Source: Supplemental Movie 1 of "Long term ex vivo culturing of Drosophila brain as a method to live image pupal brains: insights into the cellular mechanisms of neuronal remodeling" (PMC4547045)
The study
The authors dissect brains from Drosophila pupae, keep them in culture medium (Schneider's insect medium with serum, antibiotics, ascorbic acid and the steroid hormone 20-hydroxyecdysone), and test whether such explants can be used for long time-lapse imaging.

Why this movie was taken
It is part of the basic description of whole brains in culture. A brain dissected at 12 h after puparium formation (APF) was imaged for 12 h, with a z-stack every 10 min. The view is a single greyscale panel that looks like transmitted light, with no fluorescent marker visible; genotype, hormone concentration, microscope and scale are not given for this movie. The first frame is a title card; the clock at top left of the image gives time in culture (h:min). The black border is not part of the sample.

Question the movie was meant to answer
What happens, if anything, to the overall size and shape of a pupal brain during 12 h in culture?

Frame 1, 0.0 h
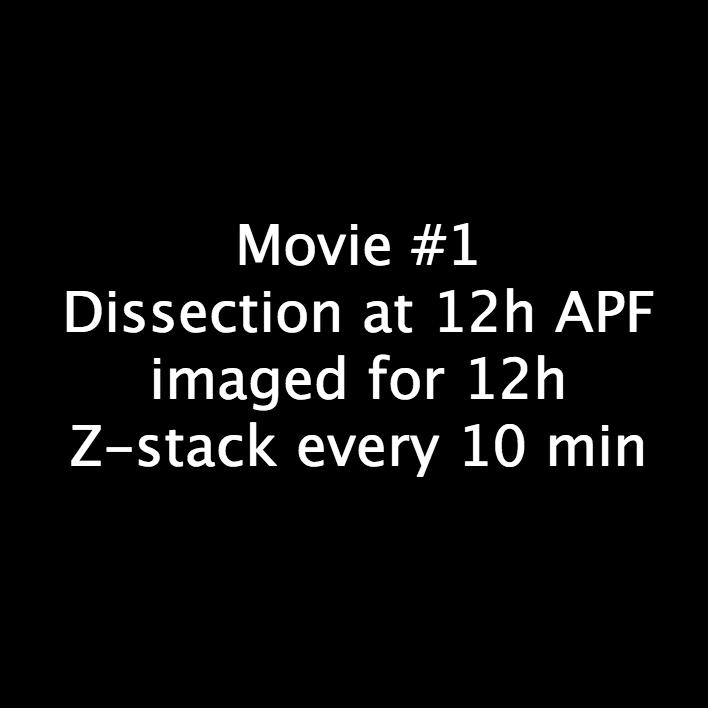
The system is a Drosophila brain removed from the pupa 12 h after puparium formation, when a larval brain is being rebuilt into an adult one. It has two central brain hemispheres flanked by developing optic lobes, with the ventral nerve cord behind; neuronal cell bodies form an outer rind around a neuropil of axons, dendrites and synapses, and glia wrap both. From other work, pulses of 20-hydroxyecdysone drive this stage through the ecdysone receptor: mushroom body γ neurons prune their larval axons and glia engulf the debris, while neuroblasts still divide and new optic lobe neurons send out processes. In the intact pupa the brain also changes its overall form: the hemispheres probably spread sideways, the optic lobes expand, and later the lamina rotates, a step that is incomplete in cultured brains (PMC4728134).

Dissection cuts the brain off from hemolymph, tracheal oxygen supply, neighbouring tissues and its own hormone source, so medium with added ecdysone must stand in for them. The movie asks whether the isolated brain keeps, loses or remodels its size and shape over the next 12 h, roughly 12 to 24 h APF.

This frame is only a title card giving the dissection age and the 10 min interval, so no tissue is visible and the brain's starting shape and health cannot yet be judged.

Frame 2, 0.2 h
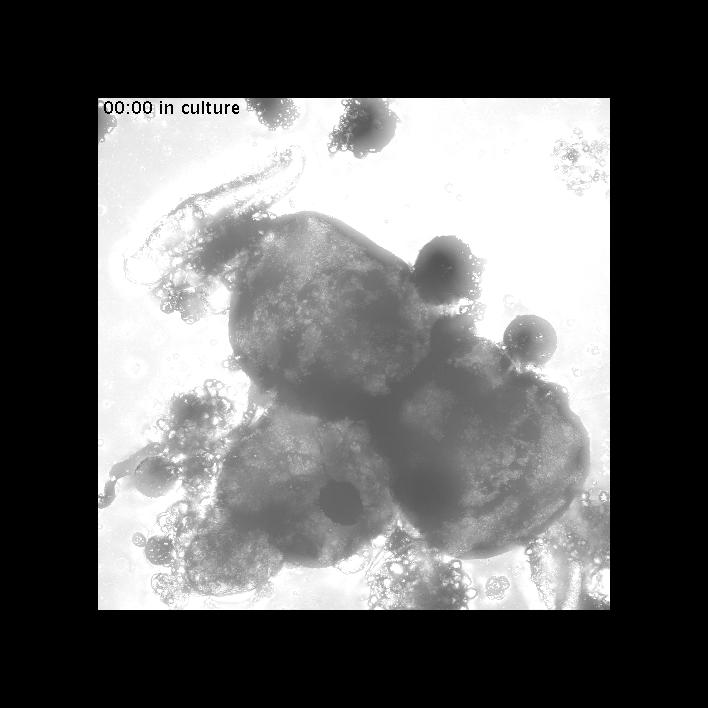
At the start of culture (clock 00:00), the brain is compact and intact. Two large rounded lobes, most likely the hemispheres with their optic lobes, join a third that is probably the ventral nerve cord. Contrast comes from absorption and scattering, so the darkest region, where the three meet, is probably just the thickest tissue; neuropil and single neurons cannot be resolved. The smooth, continuous outline of the two larger lobes suggests that the surface glia and their extracellular matrix, which in other work help hold the brain's shape, survived dissection.

The round, dark, droplet-edged bodies against the brain are probably larval fat body cells, which around this stage detach from one another and become spherical under ecdysone and matrix metalloproteinase action. Vesicle-rich clumps nearby are probably fat or other tissue torn in dissection. This is the baseline: hemispheres close together, with no change to judge yet.

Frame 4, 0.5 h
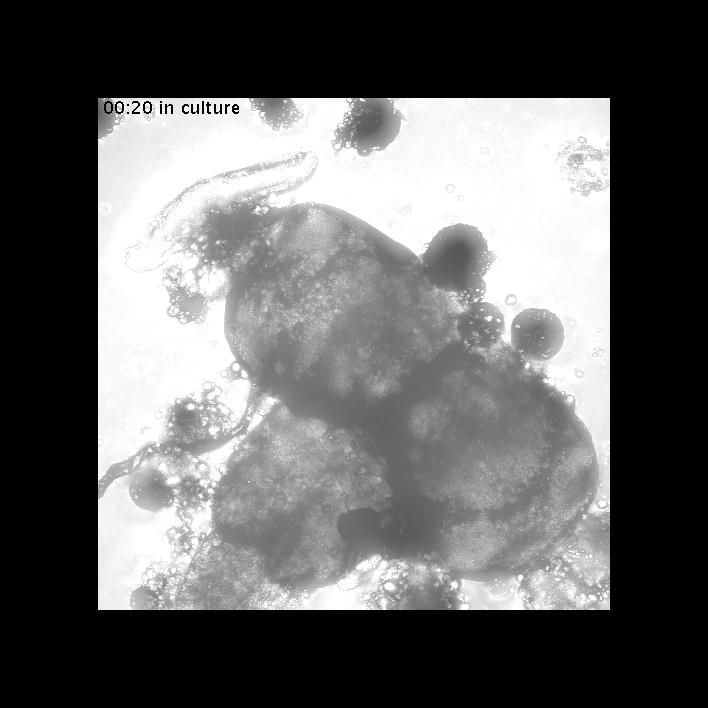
The explant is probably settling and flattening rather than growing. In 20 min all three lobes spread outward at their free edges, by roughly 3 to 6% of a hemisphere's width and almost entirely in the first 10 min. That is too fast for neuroblast division to add the bulk; in other work a larval neuroblast takes about an hour or more per division. Gravity and adhesion to the dish acting on soft tissue fit better, and the lobe on the far side of the junction now transmits more light, as thinner tissue would. Osmotic swelling in the new medium, or a focus shift, could contribute.

The brain's surface stays smooth and its lobes joined. The notch between the probable nerve cord and the neighbouring lobe closes as tissue presses together, so the hemispheres show no clear separation yet. Probable fat body cells are carried along: one emerges from the cleft between the lobes as a separate sphere, and the dark body over the nerve cord shifts toward the closing notch and the neighbouring hemisphere, probably passively.

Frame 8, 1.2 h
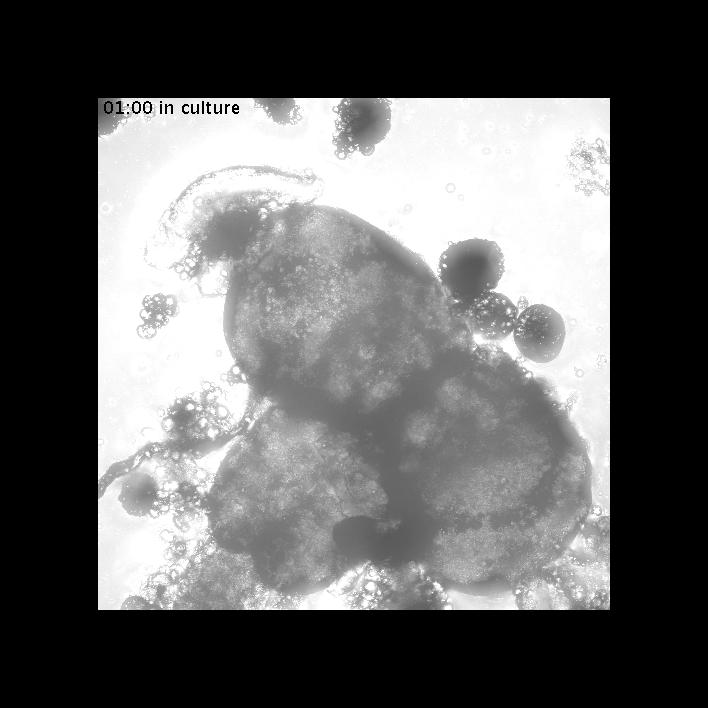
The brain is now readjusting its shape without clearly growing. The hemisphere next to the probable fat body cells shifts toward them and fills more of the cleft it shares with its neighbour. That neighbour draws in its outer flank by about 4% of its width while lengthening a little at its lower free edge. Gains in one direction are partly offset by losses in another, which fits soft tissue relaxing and rolling against its contacts better than sustained osmotic swelling. Slow tension in the surface glia and matrix could contribute, but cannot be separated from settling here.

The probable fat body cells stay rounded and droplet-filled. The one in the cleft moves outward as the tissue bulges, so it is probably being pushed, and a small vesicle cluster comes away beside the same hemisphere, probably loosened dissection debris. The brain's outline remains continuous, with no gross disintegration and no separation of the hemispheres yet.

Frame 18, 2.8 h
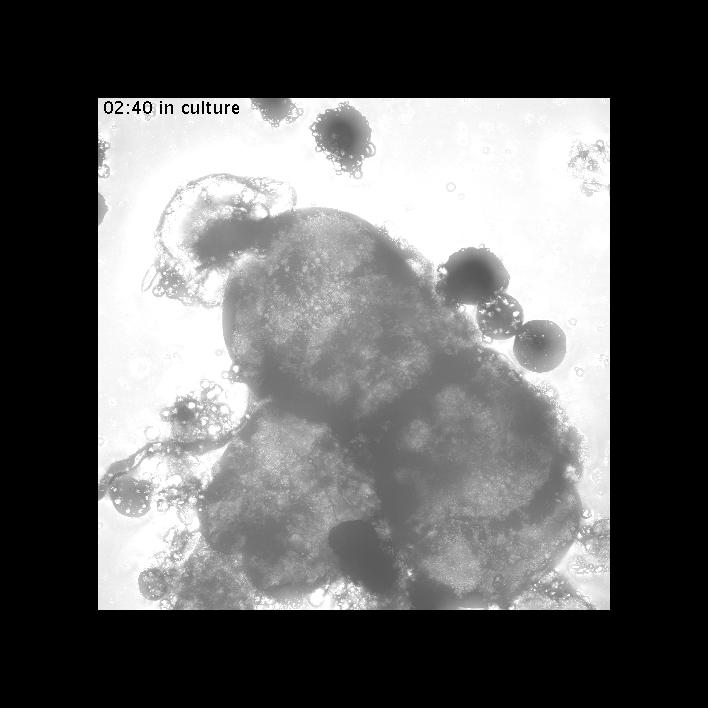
The brain keeps its three-lobed form and overall size, but its surface is starting to change. The outer flanks facing the fat body cells grow a granular fringe: the lobe beyond the cleft, which already carried a few granules at 01:00, is fringed by about 01:30, and the other hemisphere's smooth flank follows from about 01:50. By 02:40 the fringe is widest. This could be surface glia blebbing or shedding, or the matrix sheath loosening. In other work that sheath is remodelled during metamorphosis, so stage-appropriate change and culture damage are both possible. Debris or blood cells sticking to the flank would look similar. The intact surface I inferred earlier is therefore less certain here.

The lobe beyond the cleft draws in its outer flank again, by about 5% of its width, while its free end extends, and the probable nerve cord widens slightly, so reshaping continues without clear growth. The thin sheet at the other hemisphere's tip curls into a cup, probably recoiling or contracting as an epithelium that is torn or is an attached eye disc, and gathers the loose vesicle cluster. The rounded fat body cells separate and touch again, probably jostled passively.

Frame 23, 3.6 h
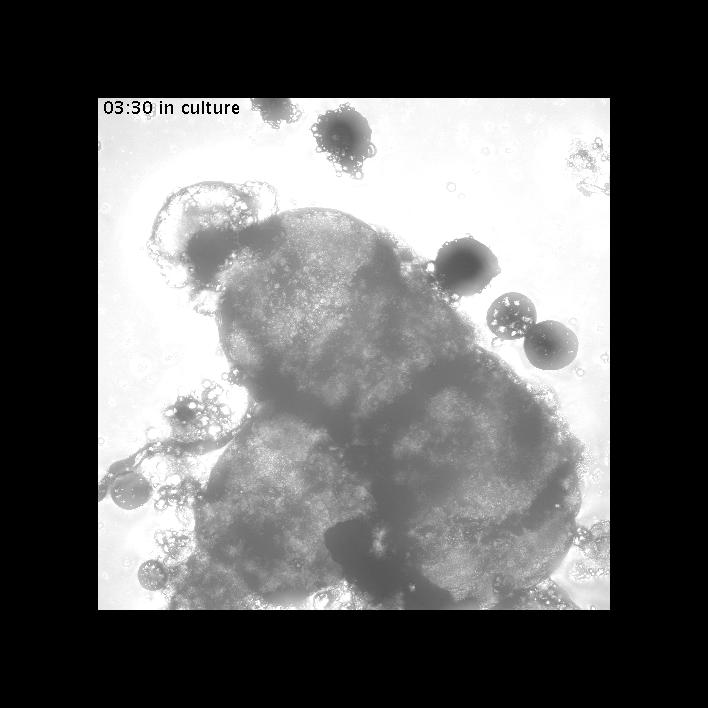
The brain holds its overall size and three-lobed form, so the early settling has largely slowed. The hemisphere flanked by the fat body cells and the probable nerve cord both edge outward slightly on the side away from those cells, a small shift that fits continued relaxation better than growth. The granular fringe persists along the outer flank but does not spread steadily, and it looks thinner near the cleft. That argues against rapid surface breakdown, though limited glial blebbing, matrix loosening or attached debris remain possible.

The torn sheet keeps folding into a tighter cup against the hemisphere's tip and draws its vesicle cluster in, probably through epithelial contraction or elastic recoil. The largest probable fat body sphere parts from the droplet-rich one around 03:00, while the two smaller spheres stay in contact, suggesting uneven adhesion or passive drift. A small translucent gap opens beside the dark body over the nerve cord, probably as overlapping tissue shifts. The hemispheres still show no separation.

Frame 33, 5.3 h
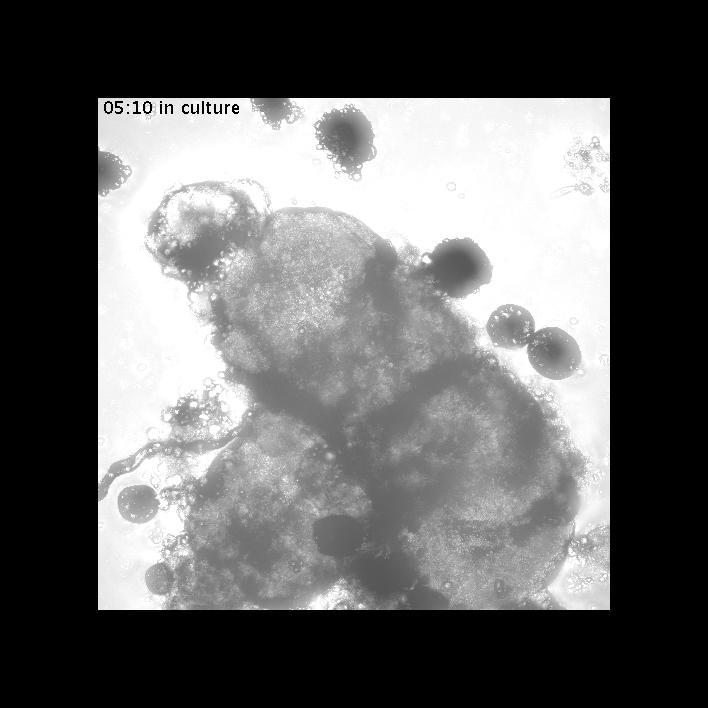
The brain keeps its overall size and three-lobed form, but local reshaping continues without net growth. The probable nerve cord widens slightly on its free side, while the neighbouring hemisphere's facing flank bulges outward by about 5% of the lobe's width, loses its smooth contour and becomes uneven and granular. So surface change is no longer limited to the side facing the fat body cells; glial blebbing, matrix loosening or debris gathering there remain possible.

The torn sheet compacts further and overlaps the hemisphere less, as if contracting or recoiling away from it, with no sign that it pulls the brain along.

The dark mass over the nerve cord resolves into a rounded body and darker neighbours as its translucent gap closes, mostly after 04:20. This suggests clustered fat body cells loosening and rounding, so I should not have treated it as a single body. The paired spheres pivot but stay joined at a narrow contact, which points to residual adhesion. The inclusions in one look fewer at 05:10, but rotation or focus could explain that without lipid loss.

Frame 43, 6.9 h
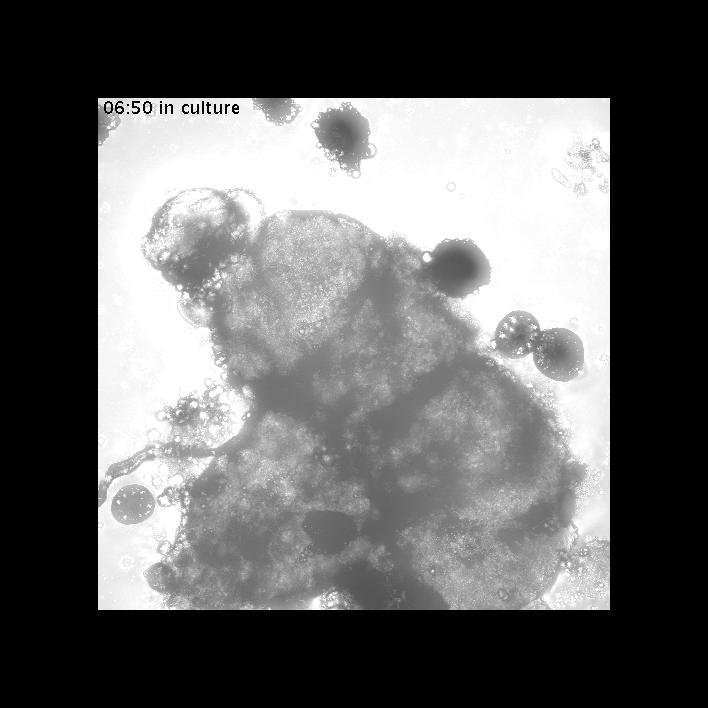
The brain is nearly at a standstill, holding its three-lobed form and its visible area to within about 1%, without hemisphere separation. The probable nerve cord edges outward a little until its granular side nears the small sphere beside it. The neighbouring hemisphere's tip drops slightly, but in one step between 06:20 and 06:30 in which the nerve cord and far hemisphere also shift slightly inward, so a brief slip or focus change explains it better than slow flattening. The retreat of the far hemisphere's outer flank has stopped, so the early settling appears finished. Both granular flanks persist without breaking up.

The torn sheet rounds into a more nearly closed, vesicle-like form with a translucent pocket alongside. Torn epithelia often curl and seal this way through contraction or recoil, but fluid filling could also help.

In the paired probable fat body cells, bright inclusions reappear in the smaller one, which argues against lipid loss and for rotation or focus. Their narrow contact broadens, consistent with adhesion. The dark body over the nerve cord becomes less round, so the progressive rounding I suggested is not sustained; compression or overlying tissue could explain this.

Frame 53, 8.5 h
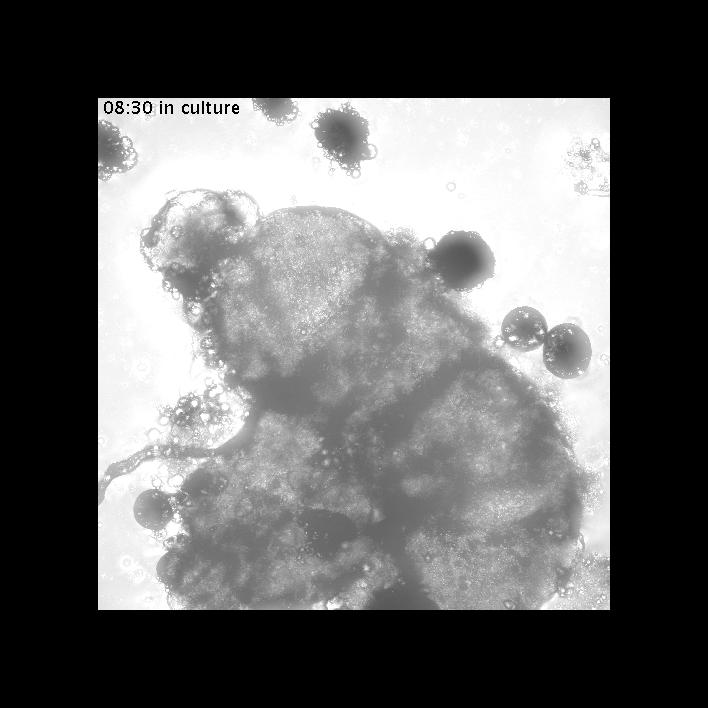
The brain has switched from holding still to expanding. From about 07:00 both hemispheres advance toward the fat body cells, the tip rises into a smooth dome, and visible area gains roughly 5% in 100 min, while the junction and attached strand barely move. The outer flank beyond the cleft, which had been retreating since the first hour, now moves out. The probable nerve cord also advances along its upper flank near the strand, although its lower end draws in slightly. Advances in opposite directions from a nearly fixed centre argue against the whole explant rolling or drifting. Mild osmotic swelling, flattening of softening tissue, a sheath that restrains it less, or some growth could each produce this, and an outline in one view cannot separate them.

The small sphere beside the nerve cord comes up against it, mostly after 07:40, as the cord's upper flank advances and sticky debris perhaps draws the sphere in. The paired fat body cells shift outward together, probably pushed, and end joined at a narrow point, so their contact did not keep broadening. The torn sheet's pocket becomes denser, probably by further folding. Both granular flanks persist without obvious breakdown, and the hemispheres remain unseparated.

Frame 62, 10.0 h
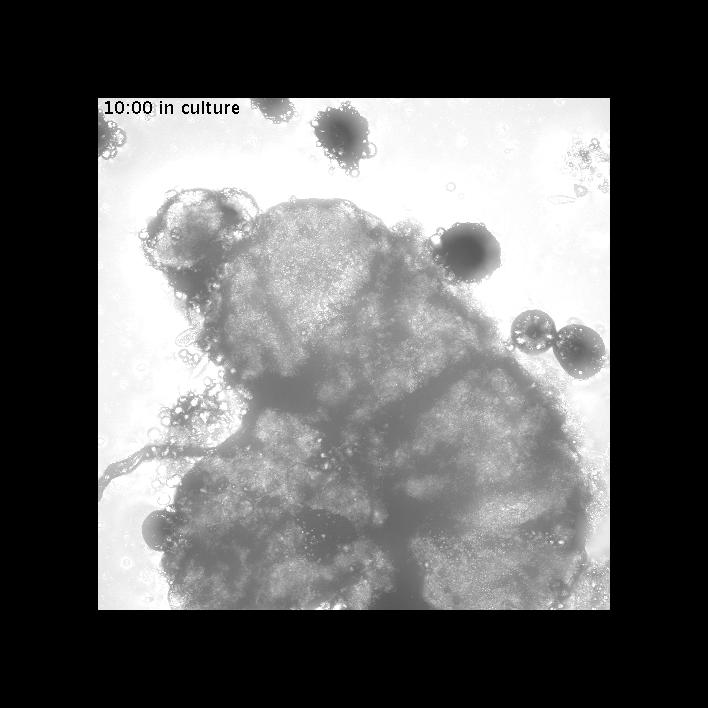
The brain keeps spreading outward. The hemisphere tip extends, and both hemispheres edge toward the fat body cells, gradually over the 90 min and with another 3% or so of visible area, while the junction and attached strand stay put, so this is not drift. The tip also transmits a little more light, which favours flattening, but mild osmotic swelling or slow growth is not excluded. The hemispheres still do not separate.

The tip keeps a mostly smooth, continuous rim as it rises, so the granular surface change has not clearly reached it; only its shoulder toward the fat body cells shows a slightly uneven, brighter edge. Clear vesicles collect along the flank below the torn sheet, probably shed membrane or debris.

The probable nerve cord's upper flank advances and overlaps the small sphere, while its lower end still draws in slightly. The paired fat body cells move outward, still joined narrowly, as if pushed, and the outer one becomes more oval.

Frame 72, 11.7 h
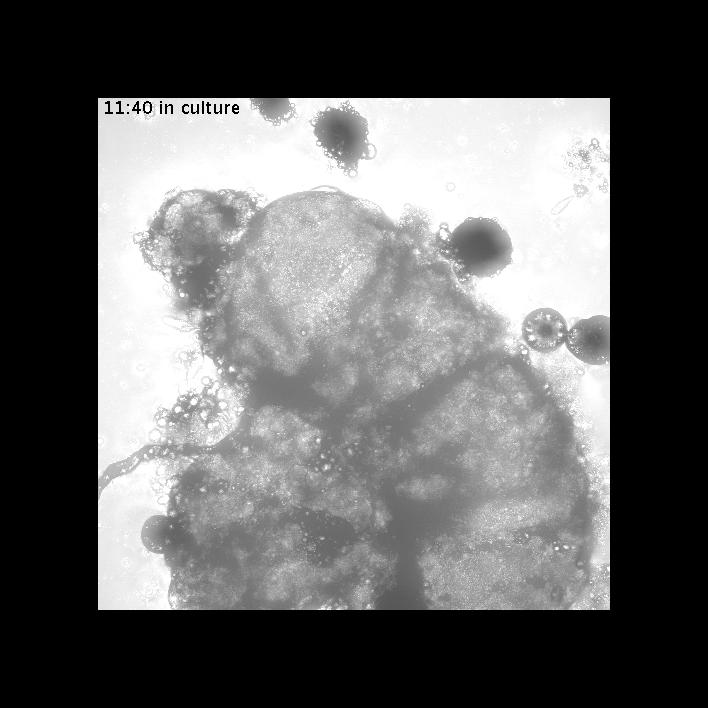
The brain keeps spreading outward on three sides at once. The hemisphere tip domes further, both hemisphere flanks advance toward the fat body cells and the probable nerve cord edges the opposite way, while the junction and attached strand barely move; visible area gains about 5% more in 100 min. Regions inside the tissue also move apart, so this is not just debris building up at the edge. These slow, opposite advances rule out simple drift. Flattening of softening tissue or mild osmotic swelling fits; growth cannot be excluded, because one view shows area rather than volume.

A thin film starts to lift from the dome's shoulder at about 10:10. It rises and falls back over the next hour and stands as a clear arc by 11:40, over tissue that stays smooth. It is possibly loosened sheath or surface glia. A granular tuft persists beside the largest fat body sphere.

The paired fat body cells are displaced outward and pivot on their narrow contact, still adhering. Near 12 h, the explant is slightly broader but remains three-lobed, without the hemisphere separation thought to occur in the intact pupa.

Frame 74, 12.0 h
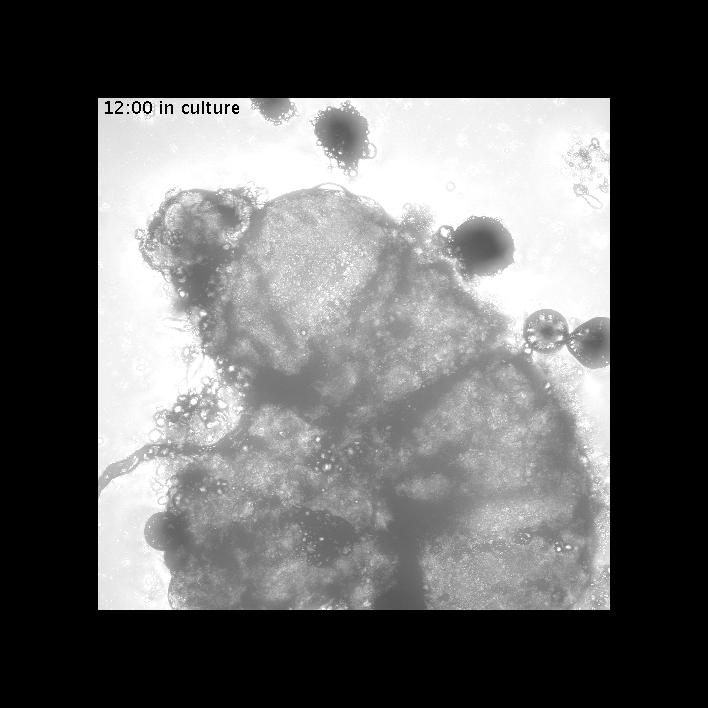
The brain ends its 12 h in culture still spreading very slightly, at about the same pace as before, with its three-lobed organization intact. The hemisphere dome, the flanks facing the fat body cells and the probable nerve cord's free edge creep outward while the junction barely moves, continuing the slow flattening or mild swelling. The film over the dome lifts into a taller, wider blister, so it is probably sheath or surface glia detaching locally, perhaps with fluid beneath, while the tissue under it stays smooth.

The paired fat body cells shift a little farther out, and the outer one tapers toward their narrow contact, as if residual adhesion resists their separation. The small sphere beside the nerve cord becomes more overlapped by it.

Overall, the explant resists gross collapse but does not visibly separate its hemispheres. In other work, older pupal eye-brain explants also change overall shape only slightly over 24 h, which suggests that large-scale rearrangement needs factors from outside the brain even while circuits inside keep developing (PMC4728134). This unlabelled view cannot show whether neurons inside remodel normally, so preserved form is not proof of healthy development.

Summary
The explant is a metamorphosing brain: neurons, neuroblasts and glia inside a surface-glial and matrix sheath, with culture medium and ecdysone standing in for hemolymph and the hormone source. It stayed joined as three lobes, probably two hemispheres and the nerve cord, and passed through three phases. In the first 20 min the lobes spread quickly, as settling tissue would. From then until about 6 h it readjusted: the outer flank of the hemisphere beyond the cleft drew in by about a tenth of its width while the probable nerve cord widened, and visible area did not grow. Parts of the surface became granular, first beyond the cleft by about 01:30 and on the other hemisphere from about 01:50. From about 07:00 the dome, both hemisphere flanks and the nerve cord's upper flank advanced outward around a nearly fixed junction, and from about 10:10 a film lifted, at first intermittently, from one hemisphere's dome.

Between 06:50 and 12:00 visible area rose by about 15%, and most regions inside the tissue moved apart by 6 to 14%, so the expansion is not only an edge effect. Flattening, mild swelling or some growth could each explain this. The torn-looking sheet curled closed, mostly by 07:00. Neuronal pruning and cell division could not be seen.

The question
The brain kept its three-lobed organization but did not keep exactly the same shape. After the initial settling its visible area held or fell slightly until about 7 h, then increased, ending modestly above its 01:00 value; lobe contours shifted, and the hemispheres did not visibly separate. The 06:50 and 12:00 frames show the expansion best: the dome, both flanks and the nerve cord's free side lie farther out by the end, while the cleft remains closed. The 01:00 and 05:10 frames show that the nerve cord had already begun to widen before the dome rose.

The movie answers the question partly. It shows outline clearly, but one view without scale, with tissue leaving the field, cannot measure volume. With no intact-pupa control, normal development cannot be judged here. Movies 2 and 3 of the same study show labelled processes, apparently mushroom body lobes, thinning over about 12 h in brains dissected at 6.5 to 7 h APF, so internal remodelling can proceed in such explants; older cultured pupal brains likewise develop inside with little change in overall shape (PMC4728134).

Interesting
1. The curled sheet at the hemisphere tip is an open arc at 01:00 and a nearly closed vesicle by 08:30. It may be an attached eye disc rather than random debris, sealing through actomyosin contraction. My confidence in the closure is high, but in its identity low. An eye-disc marker and myosin imaging, with a Rok inhibitor, would test this.

2. The film over the dome lifts, settles and lifts higher from 10:10 on, while the tissue beneath stays smooth. It appears about 3 h after the outward expansion begins, so it could be sheath detaching from a swelling lobe, stage-appropriate matrix remodelling or culture damage. My confidence in the lifting is high, in its cause low. Collagen IV-GFP with a surface-glia marker, dextran exclusion, and matrix metalloproteinase inhibition could separate these, alongside fixed pupae of matched age.

3. Bright vesicles become more conspicuous over the nerve cord near the junction between 05:10 and 12:00. They could be lipid droplets, vacuoles in dying cells, or overlying fat body debris. I am fairly sure they become more visible, but less sure that their number rises, since a spot count changes little, and unsure whether they are inside the brain. Confocal stacks with a lipid dye, a caspase reporter and a glial membrane marker would show this.

